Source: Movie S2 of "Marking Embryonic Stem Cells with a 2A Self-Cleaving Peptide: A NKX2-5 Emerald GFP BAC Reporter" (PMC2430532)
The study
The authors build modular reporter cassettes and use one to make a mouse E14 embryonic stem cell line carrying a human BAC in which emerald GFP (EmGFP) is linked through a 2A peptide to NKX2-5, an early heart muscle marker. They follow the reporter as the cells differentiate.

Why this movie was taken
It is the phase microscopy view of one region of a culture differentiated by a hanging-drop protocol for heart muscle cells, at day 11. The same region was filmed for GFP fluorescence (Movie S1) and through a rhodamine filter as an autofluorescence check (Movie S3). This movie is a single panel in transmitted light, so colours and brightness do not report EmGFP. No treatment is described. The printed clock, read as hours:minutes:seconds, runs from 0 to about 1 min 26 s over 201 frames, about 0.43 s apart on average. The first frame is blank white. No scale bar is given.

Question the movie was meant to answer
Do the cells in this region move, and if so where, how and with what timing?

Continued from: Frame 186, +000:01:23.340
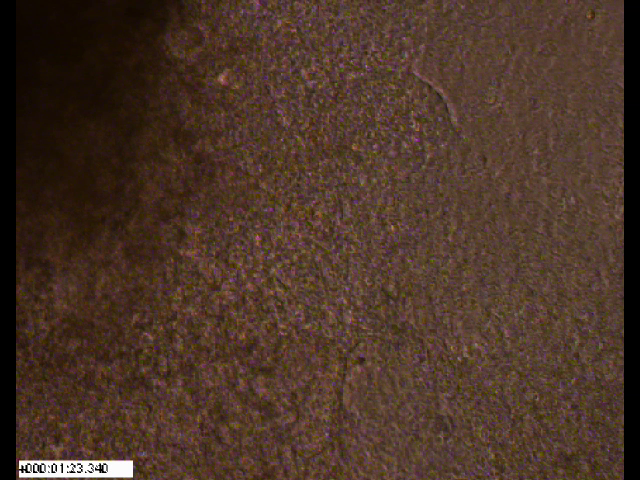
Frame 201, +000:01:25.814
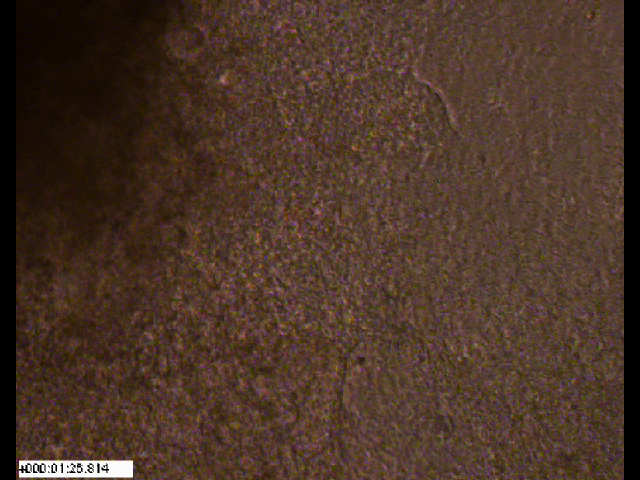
The outgrowth contracts twice more, at 84.98 s and again in this last view, bringing the total to 24 beats. The lobe's edge is a smooth arc through 84.50 s, has begun to draw inward by 84.76 s, and is kinked and flattened at 84.98 s. It is back in its arc by 85.20 s and stays at rest until it kinks again here as the multilayer moves toward it. The bright spot beside the core shifts slightly the same way and the cleft hardly moves.

The printed seconds are blurred by compression: frame order makes this moment about 86.81 s rather than 85.81 s. On that reading, the last two intervals between contracted views are 2.09 and 1.83 s, and the 45.1 s since the first beat span 23 cycles averaging 1.96 s, with none skipped. Pacemaking near 31 beats per minute is thus well supported, with modest variation from cycle to cycle. The final relaxation is unrecorded, and movement alone still cannot identify NKX2-5-expressing cells.

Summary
The culture is a day-11 embryoid body outgrowth: a dense core, a granular multilayer around it, and a flatter zone beyond a curved lobe edge. Beating probably follows the usual cardiac sequence: pacemaker-like cells fire, gap junctions spread excitation, calcium rises, sarcomeres shorten, then calcium is cleared and the tissue recoils. The frames show only the mechanical result.

After a blank first frame, tissue appears at 40.35 s, at rest, and is then followed at about 0.23 s per frame. It contracts 24 times, from 41.73 to about 86.81 s (the last printed clock is blurred), with no skipped cycle. Each time the lobe edge flattens and kinks, the lobe's interior is drawn back toward the core, and the multilayer moves out to meet it. The first 23 contractions reverse; the last relaxation is unrecorded. Each displacement is over within about 0.7 to 0.8 s, most of it within half a second. The contraction near 53.4 s looks small, probably because its peak fell between frames. There is no crawling, detachment or contracture.

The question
The movie answers this clearly: the region moves, by beating. Movement is local. Lobe and multilayer converge on the zone between them, while the dark spot by the cleft and most of the flat zone stay put. Relaxed (44.13, 63.49 s) and contracted (75.17 s, last frame) views show the difference, and 41.50 to 42.22 s spans a full beat. The mean interval is 1.96 s, about 31 beats per minute. Rhythm is steady but not exact: the first interval was at most 1.9 s, and the one before 73.09 s at least 2.06 s. Rapid, reversible, repeated movement supports cardiomyocyte contraction. Phase contrast alone cannot show NKX2-5 expression or calcium, but in the companion fluorescence movie of this region, EmGFP-positive patches occupy the lobe and much of the multilayer, broadly matching the tissue that moves most.

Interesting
1. The tissue spends over three-quarters of each two-second cycle at or near rest. In another study, unmodified mouse embryonic stem cell cardiomyocytes beat about 43 times per minute, and extra HCN4 roughly doubled this (PMC4575154), so weak HCN current could explain the slow rate here; immaturity or cooling on the microscope could too. I am confident of the brief twitch and the rate, not of the cause. Temperature-controlled imaging with an HCN blocker and calcium dye would test it.

2. The lobe's interior moves farther than its edge, and the bright spot beside the core moves the opposite way, returning as the tissue relaxes. Contracting cells therefore probably lie on both sides of the convergence zone, with the edge itself a passenger. Confidence is high for the pattern of movement and moderate for which cells are active. Displacement mapping aligned with calcium imaging and the NKX2-5 reporter, or local laser cuts, could separate active from passive cells.

3. Beat intervals vary by more than the frame spacing explains, with one long pause after an uninterrupted run averaging about 1.9 s. Drift in a single pacemaker or a shift between competing ones could cause this. Confidence is moderate that the variation is real, low about its source. Faster imaging, with voltage or calcium mapping of where each beat starts, would tell.

